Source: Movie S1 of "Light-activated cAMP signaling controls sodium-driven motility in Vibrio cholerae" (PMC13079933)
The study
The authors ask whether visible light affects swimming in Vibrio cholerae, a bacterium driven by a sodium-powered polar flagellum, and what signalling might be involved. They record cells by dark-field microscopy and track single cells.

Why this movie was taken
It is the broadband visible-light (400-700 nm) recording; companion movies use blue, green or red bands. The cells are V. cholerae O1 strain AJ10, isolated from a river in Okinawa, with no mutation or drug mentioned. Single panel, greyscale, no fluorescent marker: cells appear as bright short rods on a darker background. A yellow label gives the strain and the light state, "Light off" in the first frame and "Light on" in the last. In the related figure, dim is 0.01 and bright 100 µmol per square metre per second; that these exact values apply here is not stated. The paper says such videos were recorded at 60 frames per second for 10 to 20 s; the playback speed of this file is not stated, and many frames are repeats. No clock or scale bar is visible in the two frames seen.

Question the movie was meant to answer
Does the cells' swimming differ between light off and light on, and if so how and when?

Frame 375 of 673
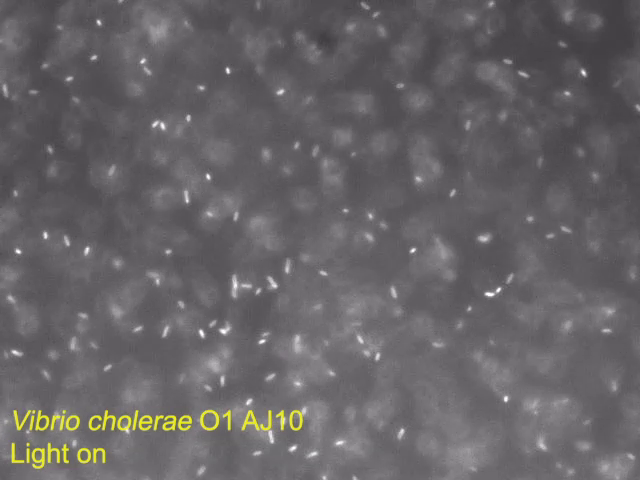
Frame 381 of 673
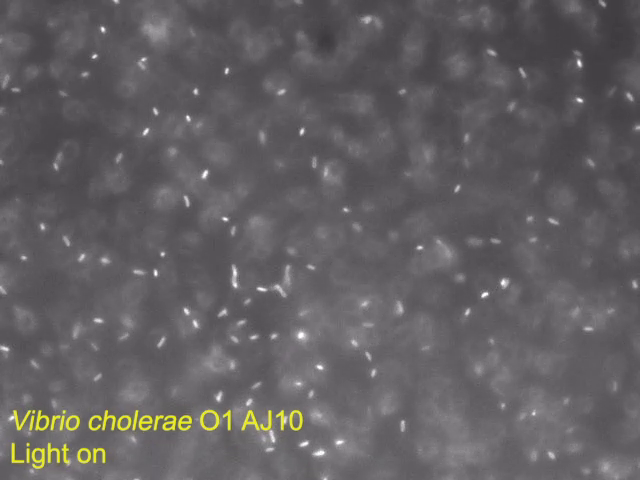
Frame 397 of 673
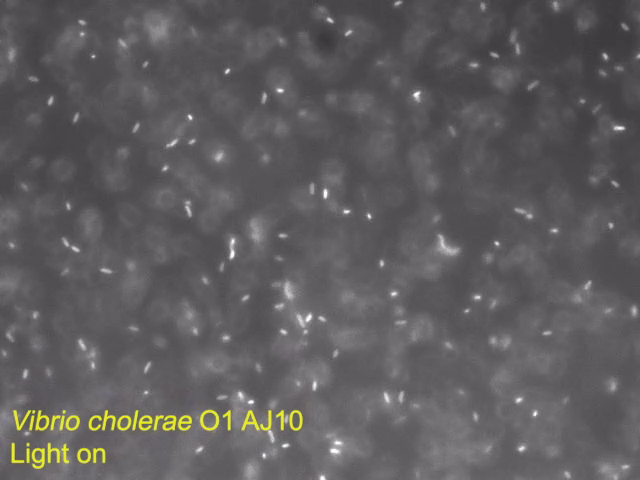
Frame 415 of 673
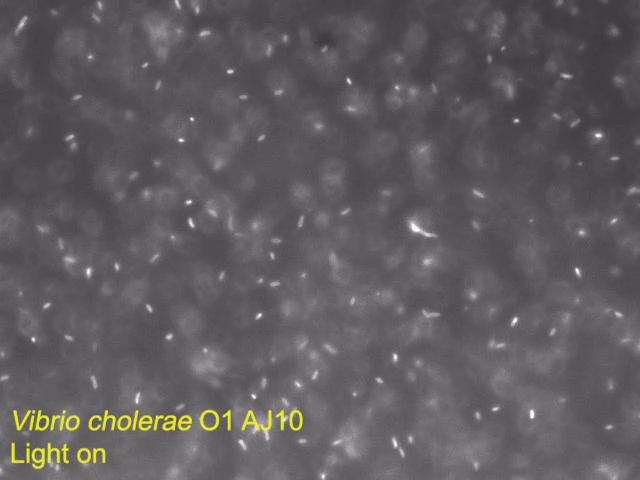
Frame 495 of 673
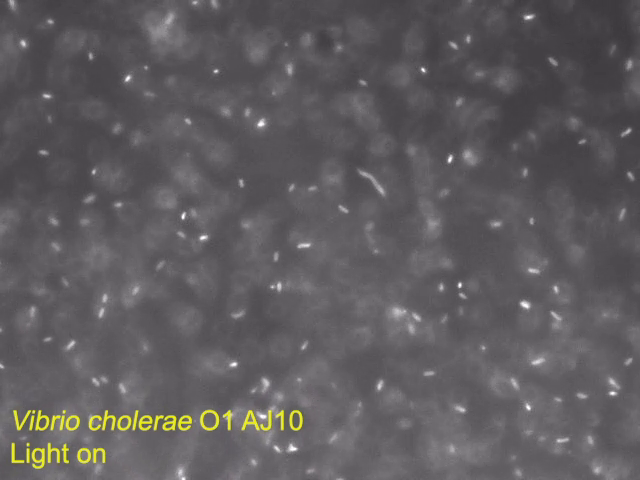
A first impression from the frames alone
Delayed, near-synchronous 1.5-fold step in swimming travel per movie frame, well after the light comes on. Seen: my frame-by-frame notes put travel at about two and a half body lengths per ten movie frames in the dark and until about frame 421. It is nearly four from about 425, in every followed swimmer within a few frames, and then stays flat to the end. Known: changes in sodium-motive force, stator number or heating would be expected to differ between cells and develop gradually. Inference: a shared step is more like a change of playback or recording interval, because the smallest frame-to-frame steps hardly changed. A real delayed rise in motor speed in all cells would be striking and is not excluded. If playback is the cause, a viewer could mistake it for photokinesis.

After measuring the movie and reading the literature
Swimmers' sudden speed-up is a playback change
About 90 video frames after the light comes on, 35 of 41 cholera bacteria that could be followed seem to speed up at the same instant, but the distance they swim per recorded image does not rise, so the film itself has most likely started to run faster.

Do these cholera bacteria suddenly swim faster some while after the light comes on? As the file plays, they do. The screen flashes white at frame 331. Afterwards motile cells cover the same ground as in the dark, 21.0 px per ten movie frames against 21.1-22.5. From about frame 423 the median is 32-34 px and stays there. Of 41 swimmers followed across frame 423, 35 rose by more than a fifth, against 20 of 417 at control frames. That tracker knew the image cadence; one that did not found 4 of 4 at the step and 6 of 56 at controls. The first reader's observation holds.

The test that would settle the cause, original time stamps, cannot be run. The next best test is the smallest jump a swimmer makes. If cells truly swam 1.6 times faster it should grow from 2.27 to about 3.6 px. It stays at 2.27 px (11 intervals before, 20 after, both in light). When I ranked the intervals on one stretch and measured them on a later one, the four groups moved 2.31, 4.45, 6.70 and 8.49 px, while mean travel per interval was 1.59 times that of early light. So what changed is how many recorded images are passed over in each movie frame, on a schedule that repeats every fifty frames. The longest jump falls 8% short of four units, and the jitter of non-swimming cells was too noisy to decide.

The change of image rate is therefore well supported; who or what made it is not tested. Camera brightness had settled about 30 frames earlier. A true acceleration survives only if the camera interval shortened by the same factor at the same moment, which I put at 3%.

The blue movie hints at a similar late change and the green one has another cadence change; neither is firm. Red, wild-type and mutant movies could not be tested this way.

The paper says cells accelerate immediately, citing this movie, and the passages I read mention no playback change. Its speed plots show about a 1.3-fold rise, absent in the cyaA mutant, and soft-agar spreading, which needs no video clock, also grows in light. I have not tested those results. The conclusion is narrow: the visible late speed-up in Movie S1 should not be read as photokinesis, and the time base should be restored before anyone measures speed from this file.

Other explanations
1. Real, synchronous rise of motor speed. Against: the smallest step stays at 2.27-2.31 px, and cells do not produce a fixed 50-frame cycle of steps (inference). It would need the true camera interval to shorten by the same factor at the same moment. About 0.03.
2. Recorder-side change of frame rate or dropped images after the flash. Still a timing artefact, a variant of the best explanation. Against: brightness had settled by about frame 390, some 30 frames earlier, and Methods state 60 fps and 10 ms exposure. About 0.15 within the best explanation.
3. Detection bias from the brighter light segment. Against: brightness and detection counts are steady across the step. About 0.01.
4. Drift or flow. Against: fixed spots stay at fixed separations. Below 0.01.
5. Gradual heating or stator recruitment. Against: most followed swimmers (35 of 41) change within a 20-frame window, and travel is then flat. Below 0.01.

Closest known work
- PMC13079933 (opened; source, nearest): same cells and movie, read as an immediate light-induced speed rise. Different here: in Movie S1 the step comes about 92 frames after the flash and is absent per recorded image.
- PMC6092124 (opened): photokinetic E. coli; after a light step speed jumps within 1 s, then relaxes over 35 s. A real response starts at light-on; here nothing changes at light-on.
- PMC8661058 (opened): sodium-driven motors recover by stator steps over about 2 minutes, not in one shared instant.
- Video-timing search: only titles and openings read, no matching case.
What is left as new: only that this one supplementary file changes its image cadence mid-clip. Repeated or skipped frames are a familiar artefact (established knowledge).

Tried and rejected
- A fixed-radius tracker failed after frame 421 and gave a false fall in speed.
- One-step intervals chosen by threshold gave 2.42 and 2.44 px in early and late light, but that selects on the outcome. Replaced by phase-assigned and held-out intervals.
- The cadence-aware tracker favours constant speed per camera step. A cadence-blind tracker was added: 4 of 4 swimmers rise at 423, but few tracks survive.
- Brownian clock: first version crashed; relaxed version is noisy and does not decide.
- S2 and S3 template fits are too noisy for a firm claim.
- Dark against light speed per step does not disprove photokinesis: the recorder's interval may differ between them and the dark images are noisier.

